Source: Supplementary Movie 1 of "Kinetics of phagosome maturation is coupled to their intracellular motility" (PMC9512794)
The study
The authors feed IgG-coated 1 µm sensor particles to RAW264.7 mouse macrophages and follow single phagosomes, measuring their movement, acidification and fusion with lysosomes. In some experiments they pull magnetic particles with magnetic tweezers.

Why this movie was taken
It is the condition without magnetic manipulation, for comparison with a movie of magnetically pulled phagosomes. Particles carry the FRET donor Alexa568 (donor emission, magenta). Lysosomes were preloaded with BSA-Alexa647-biotin, the FRET acceptor. Emission in the FRET channel (donor excitation, acceptor emission) is cyan; before correction this channel can also contain bleed-through from donor and from directly excited acceptor. It is not stated whether the displayed images are corrected. Single-panel, time-lapse epi-fluorescence, 4 s per frame; printed clock (read as min:s) 00:00 to 17:24. Scale bar 5 µm. Whether the cells were resting or activated is not stated for this movie.

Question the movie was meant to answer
Without magnetic force, how do the particles' position and their donor and FRET-channel signals behave over time?

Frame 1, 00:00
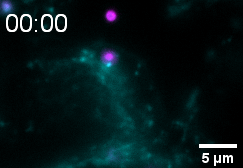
A RAW264.7 macrophage is meeting IgG-coated particles, which its Fcγ receptors recognise. From other work, receptor signalling drives actin to wrap membrane around such a target and seal it into a phagosome. Dynein and kinesin then move the phagosome along microtubules, usually toward the lysosome-rich perinuclear region, where it acidifies and fuses with lysosomes; in other macrophages, however, 1 µm phagosomes move irregularly and often outward, with actin contributing (PMC5719076). Here, fusion should deliver BSA-Alexa647-biotin to the particle, probably captured by a biotin-binding protein on its surface. Acceptor held close to Alexa568 would then lower donor emission and raise the FRET-channel signal. Without magnetic pulling, any directed transport must come from the cell.

At the start, one particle lies at the cell's margin and is dominated by donor emission, so it shows little sign of lysosomal content mixing. A compact FRET-channel spot touches its cell-facing side. This is probably a loaded lysosome seen through directly excited acceptor, since similar puncta lie far from any particle; contact alone does not show fusion. Whether this particle is already internalised cannot be told from one frame. A second donor-bright particle sits beyond the visible cell edge, apparently unengaged, and serves as a useful reference. Lysosomal signal is denser deeper in the cell, while a separate particle near the field's edge already carries both signals, perhaps from earlier fusion.

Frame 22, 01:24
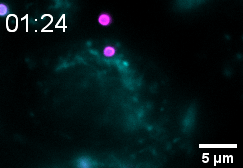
The macrophage keeps the margin particle in its periphery for these 84 seconds, with no sustained inward transport. The particle shifts about 0.7 µm toward the cell edge, mostly in the first half-minute, while its blurred halo sharpens, so it or the surrounding cortex also moved in height. Membrane and actin rearrangement around a new or forming phagosome could do this before dynein-driven transport takes hold, but uptake remains unproven.

The lysosomal spot touching it fades or leaves within about 45 seconds, while the particle stays donor-dominated. This argues for transient contact rather than substantial content transfer, and focus change could contribute. Lysosomes keep rearranging on either side, so the machinery for fusion is nearby.

Beyond a lysosome-poor gap at this cell's far side, a blurred body carrying both signals travels roughly 4 µm sideways. It is probably an older, acceptor-containing phagosome inside a neighbouring macrophage, so it shows that such transport occurs in this culture, not that this cell is doing it. The outer particle, treated earlier as a reference, shifts about 0.7 µm near the end, so it is not a fixed positional reference; loose tethering or an unseen protrusion is possible.

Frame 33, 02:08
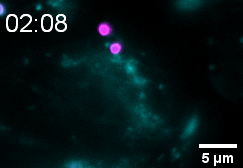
The macrophage now appears to be drawing in the outer particle, which moves about 1.3 µm toward the cell, fastest around 01:40–01:52 (roughly 0.06 µm/s). This persistent approach weakens the earlier view of it as unengaged. Macrophage filopodia are known to pull bound particles inward through actin-based retraction, so an unlabelled protrusion is a likely explanation, though drift of a loose particle is possible.

The margin particle still gains no inward run: it shifts about 0.9 µm outward and along the cell edge. With the outer particle's approach, this narrows their spacing from about 4.2 to 2.9 µm.

A lysosomal punctum appears against the margin particle's outer flank by 01:40 and stays close through 02:08, while other lysosomal signal reaches its cell-facing side. Cytoplasm therefore probably extends around or past this particle, consistent with uptake, but overlap in height could look the same. Its signal remains donor-dominated, so nearby lysosomes have not produced detectable content transfer.

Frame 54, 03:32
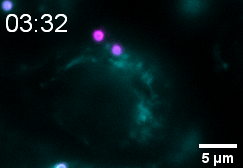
The margin particle is probably now in a sealed phagosome that is starting to receive lysosomal content. Its FRET-channel signal climbs slowly relative to donor, from about 0.27 at 02:16 to 0.37 by 03:32, while the outer particle stays near 0.2, the level expected from donor bleed-through. The gradual rise suggests small or partial fusions delivering acceptor, although light from the lysosomes massed on its cell-facing side contributes to so small a change.

Its weaker donor cannot be read as FRET quenching. Most of the loss comes in one step at 03:00, when both particles dim together and the focal plane has evidently shifted. Only the outer particle recovers by 03:32, so the phagosome probably lies at a different height.

The phagosome moves only about 0.3 µm, so any fusion begins without an inward run first; lysosomes are already there to meet it. They form a crescent around a rounded lysosome-poor zone, probably the nucleus, so this phagosome can be near the cell's margin and still close to its main lysosome pool.

The outer particle moves about 1.1 µm inward and along the cell edge, still compatible with a protrusion pulling it, but its spacing from the margin particle stays near 3 µm. Nearby, lysosomal signal draws out into a strand along the cell edge, probably tubular lysosomes extended along microtubules.

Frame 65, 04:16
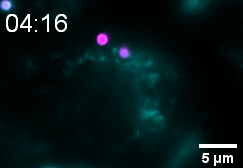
The phagosome keeps the acceptor it has gained and may be adding a little more. The FRET-channel light that follows its own donor pattern rises from about 0.22 to 0.27 of donor, against 0.19 for the outer particle. This happens while the lysosomes massed on its cell-facing side thin and spread out, which weakens overlapping light as the explanation and supports real content transfer in small amounts. The outer particle remains donor-dominated.

The phagosome moves about 1 µm along the cell edge, still without an inward run. Lysosomal clusters along the same flank shift a similar distance the same way, so cell spreading or cytoplasmic flow is probably carrying them together, rather than motors hauling the phagosome alone. The outer particle advances about 0.7 µm inward, yet spacing widens to about 3.4 µm.

Between 03:40 and 03:52 the lysosomal strand resolves into a row of puncta, which persists to 04:16. Tubule beading or fission is likely, though vesicles lined up on a microtubule could look similar. A punctum also sharpens between the two particles, next to the phagosome, without visibly merging.

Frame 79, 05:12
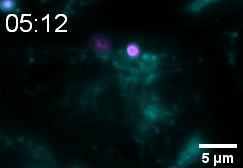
The macrophage brings a lysosome into contact with the phagosome, which now clearly carries lysosomal content. The punctum on the side facing the outer particle closes from about 1.6 µm at 04:36 to touching, bright, by 05:04. This is probably docking; whether it fuses is unclear, because at 05:08 the focal plane shifts in a single step and the punctum is no longer distinct.

That shift sharpens tubular lysosomes around the phagosome, brightens the phagosome and blurs the outer particle, so the two sit at different heights, with the phagosome closer to the tubule-rich level. In sharp focus its donor is nearly as bright as at 02:16, yet its FRET-channel signal is about 1.7 times as strong. Defocus therefore explained most of the earlier donor dimming but not the FRET-channel gain: partial content mixing is likely, with little measurable quenching.

The phagosome creeps about 1.1 µm along the cell edge, roughly 0.02 µm/s and still not inward. Phagosomes in other macrophages average about 0.03 µm/s (PMC5719076), so this slow pace does not by itself exclude motors or actin. The row of lysosomal puncta reads as a continuous strand again at 04:24 before shortening and fading, which argues against lasting tubule fission.

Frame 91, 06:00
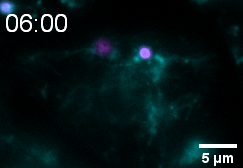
The phagosome is still travelling along the cell edge, away from the outer particle, and has probably taken on a little more lysosomal content. It covers about 1.7 µm, at roughly 0.05 µm/s until about 05:28, then slows and nearly stops by 05:52. Only about 0.3 µm of this is inward. Lysosomes ahead of it shift the same way, so cytoplasmic flow could contribute, but the outer particle moves only about 0.6 µm inward and spacing widens to about 5.6 µm. Some motor pulling along edge-parallel microtubules is therefore plausible.

From 05:28 a lysosome is visible on the trailing flank and keeps pace with the phagosome, suggesting tethering. It remains distinct at 06:00, so it has not fully merged. Meanwhile the phagosome's FRET-channel share rises modestly while its outline stays sharp, consistent with partial content exchange, though its source is unknown.

The lysosomal mesh beneath condenses into a cluster beside the phagosome and a tract running inward, while thin tubules extend along the edge, probably on microtubules.

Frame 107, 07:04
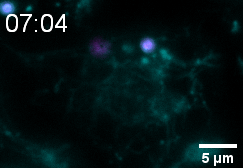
The phagosome gains a clear step of lysosomal content while a lysosome is touching it. Between about 06:16 and 06:40 its FRET-channel signal rises from roughly 0.55 to 0.65 of donor, in sharp focus and with donor nearly steady. During this time the bright lysosome slides from its trailing flank to its cell-facing side, still in contact until about 06:32, then separates, from about 1.4 to 2 µm. The gain outlasts the contact, so simple overlap is unlikely. The lysosome remains distinct, which fits a brief, partial fusion; kiss-and-run exchange is known between late endocytic organelles in other cells (PMC8186482). The link is still only timing, since other lysosomes lie nearby and no merging is seen.

From 07:04 the phagosome blurs and both signals change abruptly, so the further apparent jump at that moment is not a safe measure of delivery.

The phagosome creeps about 1 µm outward at roughly 0.016 µm/s, so maturation advances without inward transport. Cell movement, actin or opposing motors could all produce so slow a drift. Meanwhile the inward lysosomal tract disperses and tubules form a branched network toward the cell's flank, probably along microtubules.

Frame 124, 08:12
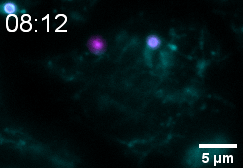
The macrophage holds the phagosome in its periphery as a partly mature compartment, and lysosomal delivery seems to have levelled off. The phagosome's mixed donor and FRET-channel signal persists in sharp focus with no clear further rise, so blur did not create the change seen at 07:04. The outer particle brightens and sharpens from about 07:36, probably by moving relative to the focal plane, yet stays donor-dominated, consistent with little or no acceptor reaching it.

The phagosome shifts about 0.8 µm outward along the cell edge, mostly before 07:36, then nearly stalls. Lysosomes on its cell-facing and leading sides shift with it, favouring shared cytoplasmic or cortical movement over an independent motor run. Spacing from the outer particle widens to about 7.4 µm.

The cell-facing lysosome remains distinct until 07:48; by 08:00 diffuse, elongated lysosomal signal reaches the phagosome instead. Tubules may be renewing contact, but the changing focus leaves this uncertain, and no fusion is evident. Elsewhere, the flank network breaks up while tubules extend along the cell's far side.

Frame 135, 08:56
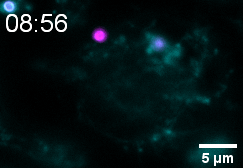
The phagosome makes a vertical excursion rather than a maturation step. From about 08:20 to 08:36 it blurs and loses most of its donor and FRET-channel signal, and the lysosomes around it blur too, while the outer particle stays steady in the same frames. This patch of cytoplasm therefore moved in height. At 08:56 both particles brighten within one frame while basal lysosomes of the neighbouring cell blur, so refocusing, not a return of the organelles, brings them back. The new plane lies away from the basal tubules, so the phagosome probably rose; the distance cannot be measured here.

Once visible again, the phagosome has a similar donor-to-FRET balance, so no acceptor gain is evident. A cluster of lysosomal puncta and short tubules touches its trailing and cell-facing sides. Their thickened signal from 08:28 was partly blur, so fresh recruitment is not shown, although such close packing would raise the chance of docking. In the plane of view the phagosome dips about 0.5 µm inward by 08:40 and ends about 0.8 µm further along the edge.

The outer particle drifts steadily about 1.2 µm away from the cell interior, roughly 0.03 µm/s. This reversal weakens my filopodial-pulling explanation, favouring a loosely tethered particle or a moving cell margin. It remains donor-dominated in sharp focus, so no acceptor delivery is evident.

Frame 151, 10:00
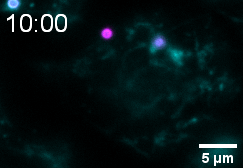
The macrophage keeps the phagosome almost in place while reorganising the lysosomes around it, with no convincing new content transfer. The earlier cluster resolves into a punctum beside the phagosome on its cell-facing side, distinct at 09:08 and still touching at 10:00, and a larger mass that condenses near its leading flank. Prolonged contact suggests docking, but the phagosome's donor-to-FRET balance stays similar and the punctum does not visibly merge, so proximity is not enough for substantial fusion here.

The phagosome goes about 0.7 µm along the edge by 09:40, then returns, ending only about 0.2 µm from its start. Such reversals fit elastic tethering or opposing motors, which the movie cannot separate.

The outer particle reverses again, moving about 0.9 µm along the margin toward the phagosome, mostly after 09:16 at about 0.02 µm/s; spacing falls from about 7.8 to 7.0 µm. This back-and-forth still favours tethering over steady retraction. Lysosomal tubules now arc through the intervening cytoplasm, yet the particle remains donor-dominated, with no sign of acceptor delivery.

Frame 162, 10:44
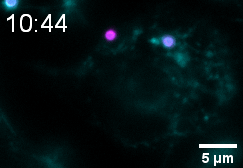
The phagosome breaks away from the lysosome it had been touching, without a clear gain of lysosomal content. The two stay in contact until about 10:24; a gap then opens, and their centres go from about 1.2 to 1.9 µm apart by 10:44. The lysosome remains distinct, and the phagosome brightens in both channels as it comes into focus with a similar donor-to-FRET balance. The docking I suggested at 10:00 was therefore reversible, or only close apposition.

The phagosome moves about 1.2 µm along the cell edge, creeping until 10:24, then at roughly 0.04 µm/s, with no inward run. The lysosomal mass on its leading flank shifts only about 0.7 µm, more inward, and the left-behind lysosome moves outward. These differing paths make pure cytoplasmic flow less likely; motor pulling or released tension in a tether could contribute.

The outer particle follows by about 0.5 µm and remains donor-dominated. Along the cell's flank, lysosomal strands resolve into scattered puncta, probably through tubule remodelling, although changing height could contribute.

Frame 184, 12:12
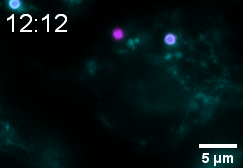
The macrophage shuttles lysosomes to and from the phagosome without clear further content delivery. A lysosomal punctum, perhaps the one that had just separated, touches the trailing side again by 11:12, so that break was not final. By 11:28 a gap has reopened, and a pair of puncta then travels about 1.8 µm toward the outer particle in 16 s (roughly 0.1 µm/s), plausibly motor-driven. The phagosome keeps a similar donor-to-FRET balance, so this was another brief contact with no detectable transfer.

The phagosome moves about 0.7 µm the same way from 11:28 to 11:44, then returns by 12:12. The puncta partly reverse with it, suggesting shared cytoplasmic movement on top of their faster transport; opposing motors are also possible. Net displacement is only 0.3 µm.

The outer particle creeps about 1 µm toward the phagosome. Lysosomes gather roughly 2 µm from it, yet it stays donor-dominated. The mass at the phagosome's leading flank gives way to two detached puncta on its cell-facing side, while tubules form a network along the cell's flank.

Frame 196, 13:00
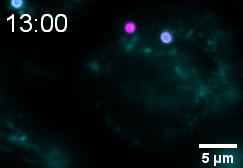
The phagosome probably takes on a further small dose of lysosomal content. In sharp focus its FRET-channel signal rises from about 0.82 to 0.91 of donor between 12:16 and 13:00, with its donor nearly unchanged, and the outer particle shows no such shift. Lysosomal signal fringes its cell-facing side from 12:12, so a source is close, but no lysosome is seen to merge.

Meanwhile the macrophage sends a lysosome away from the phagosome, along its edge toward the outer particle. This punctum, one of the two on the phagosome's cell-facing side, covers about 2.8 µm in 48 s, mostly at 0.06–0.1 µm/s. Until 12:44 the phagosome edges about 0.4 µm the other way, so shared cytoplasmic flow cannot explain the run; microtubule motors are likely. The phagosome then reverses, moving about 0.9 µm in the lysosome's direction by 13:00, perhaps pulled along a similar track.

The outer particle moves about 1.8 µm along the margin toward the phagosome, pausing between 12:28 and 12:44, and spacing falls from about 6.9 to 4.9 µm. Its neighbouring lysosomes compact and nearly touch it at 12:28–12:36, then spread and separate. The particle stays donor-dominated, so this close approach delivered no detectable acceptor. Cytoplasm evidently reaches very near it, but whether it is internalised remains unresolved.

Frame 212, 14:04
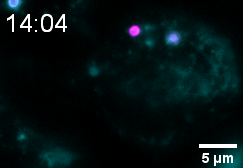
The macrophage brings a lysosome against the outer particle, again without detectable content transfer. The lysosomal patch beneath this particle draws into a strand reaching toward it by 13:12–13:20, and from 13:32 to 13:52 a punctum sits at its phagosome-facing side. By 14:04 lysosomal signal lies about 1.7 µm away, level with or beyond the particle's outward side, while the particle stays donor-dominated. Cytoplasm therefore probably extends alongside it, which makes engagement or uptake likelier but still unproven.

The lysosome that had run from the phagosome continues about 0.9 µm until 13:32, then reverses about 1.3 µm, plausibly through opposing motors.

The phagosome creeps about 0.9 µm away along the edge, undoing its last move. It blurs and dims from 13:20 while the outer particle stays sharp, so it probably changed height independently. Lysosomal signal abuts its cell-facing side, but its donor-to-FRET balance shows no convincing gain. Flank lysosomes spread into a broader mesh, though focus may contribute.

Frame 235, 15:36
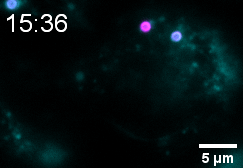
The macrophage passes a lysosome across the phagosome and then carries it off, with no lasting gain in acceptor. By 14:16 a bright punctum, probably the one that had been returning from the outer particle, overlaps the phagosome's flank on that side. At 14:28 the focal plane shifts briefly and it is lost to view; by 14:32–14:40 a punctum, perhaps the same one, sits on the opposite, cell-facing side. At 14:44 it stands clear of the phagosome, having moved inward about 1.5 µm in 4 s, and by 14:48 it seems to have joined a lysosomal patch deeper in the cell. Such speed, near 0.4 µm/s, points to a motor-driven run along a microtubule. The phagosome's FRET-channel share peaks during the overlap and falls back, so that peak was mainly the lysosome's own light. By 15:20–15:36 the phagosome is in sharp focus, and the ring at its particle's surface carries both signals, which supports acceptor retained on the particle.

The phagosome moves about 1.1 µm toward the outer particle by 14:20 (roughly 0.07 µm/s), dips slightly inward, then creeps about 1.3 µm back along the edge and outward after 14:48. Opposing motors or an elastic tether remain plausible.

The outer particle advances about 1.6 µm along the margin. Lysosomal puncta line up beside it by 14:36, and signal touches its flank at 15:36, yet it stays donor-dominated. Flank lysosomes gather into a denser band, while thin tubules extend along the far edge.

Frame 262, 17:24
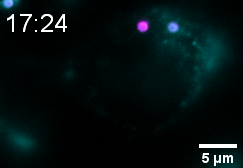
The macrophage still keeps the phagosome near its margin, with lysosomes beside it, but adds no detectable lysosomal content. The phagosome moves outward about 0.9 µm by 15:56 (roughly 0.04 µm/s), then wanders to finish about 1.3 µm from its 15:36 position.

Lysosomal puncta string inward from its cell-facing and leading sides at 16:12, compact by 16:48 and disperse by 17:24. The phagosome dims near 15:56, shows a sharp, bright ring at 16:32–17:04 and dims again at 17:12. Its donor and FRET-channel signals rise and fall together, and the outer particle dims at the same two moments, so these are mostly focus changes. In focus, its FRET-channel signal stays at about 0.9–0.95 of donor, so acceptor is retained without a new rise.

The outer particle moves only about 0.4 µm and remains donor-dominated, with uptake still unproven. Flank lysosomes consolidate into a band, then blur.

Across the movie, this phagosome probably gained lysosomal content in small steps while drifting with its cell and moving back and forth. Net inward movement was not needed after it met the lysosomes here, but the lysosome-rich crescent around the likely nucleus already lay beside it, so the movie cannot say that perinuclear lysosomes were unnecessary. Many close contacts brought no detectable transfer.

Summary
Fcγ receptors recognise IgG-coated particles and drive engulfment; lysosomes then fuse with the phagosome, delivering BSA-Alexa647-biotin to the donor-labelled particle. Here, the margin particle starts donor-dominated (00:00), with a FRET-channel signal near 0.2–0.25 of donor, close to the bleed-through level of the outer particle. That share reaches about 0.4 by 04:16, 0.5 by 05:12 and 0.65 by 06:40, holds near 0.75–0.8 from 07:30 to 12:00, then rises to about 0.9 by 13:00 and stays there. The macrophage has probably sealed the particle in a phagosome and fused lysosomes with it in small steps.

The phagosome stays near the cell's margin, creeping and reversing, beside a lysosome-rich crescent around what is probably the nucleus. It ends about 9 µm from its start. The cell body shifts roughly as far the same way, while the older mixed particle at the field's edge shows no matching shift. Cell movement therefore probably carried most of this displacement, with motors or actin adding shorter moves. It also changed height, most clearly at 08:20–08:36.

The outer particle approaches, retreats, then travels along the margin, remaining donor-dominated throughout. Lysosomes repeatedly touch both particles, often without detectable transfer.

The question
The movie answers this partly. Without magnetic force, the margin particle shows no sustained inward run, yet its signal shifts from donor toward the FRET channel (00:00, 04:16, 08:12, 13:00) and stays mixed (17:24). Irregular movement is typical of 1 µm phagosomes in other macrophages (PMC5719076). The outer particle moves more than 6 µm between 08:12 and 17:24 without a comparable shift, so movement alone does not bring acceptor. Its steady ratio also makes bleed-through or bleaching an unlikely main cause.

In the companion movie, one magnetically pulled phagosome gains FRET-channel signal faster, much of it by about 05:20. That is one phagosome in each condition, with unknown uptake times, display scaling and lysosome overlap, so it is only suggestive.

Direct acceptor excitation, overlapping lysosomes, donor saturation in the display and several abrupt focus shifts (03:00, 05:08, 08:56, 14:28) prevent measurement of FRET efficiency or donor quenching. With no nuclear or membrane marker, transport relative to the nucleus and uptake of the outer particle are unresolved.

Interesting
1. Two neighbouring particles have different fates: one probably gains acceptor, while the other stays donor-dominated despite nearby lysosomes (12:12, 15:36). The outer particle may be unsealed, or in a phagosome not yet competent to fuse. I am confident of the difference, not its cause. Adding a membrane-impermeant quencher or anti-IgG would test sealing; Rab5/Rab7 markers would test maturation.

2. Lysosome contacts have unequal outcomes. One coincides with a lasting gain and then separates (06:16–06:40), as kiss-and-run fusion would; others touch and leave without obvious transfer (09:08–10:44), including one that apparently crosses the phagosome and then runs inward (14:16–14:48). Docking may often be reversible, with fusion machinery limiting delivery. Confidence is moderate because height is unresolved. Fast three-dimensional imaging, with HOPS or SNARE depletion, could distinguish docking from overlap and fusion.

3. The phagosome and the cell body relocate together over the movie, suggesting that the cell carries its phagosome. Confidence is good for shared movement, low for mechanism. Tracking both relative to nuclear, membrane and microtubule markers, then acutely inhibiting actin, microtubules or dynein, would separate cell movement from motor transport.

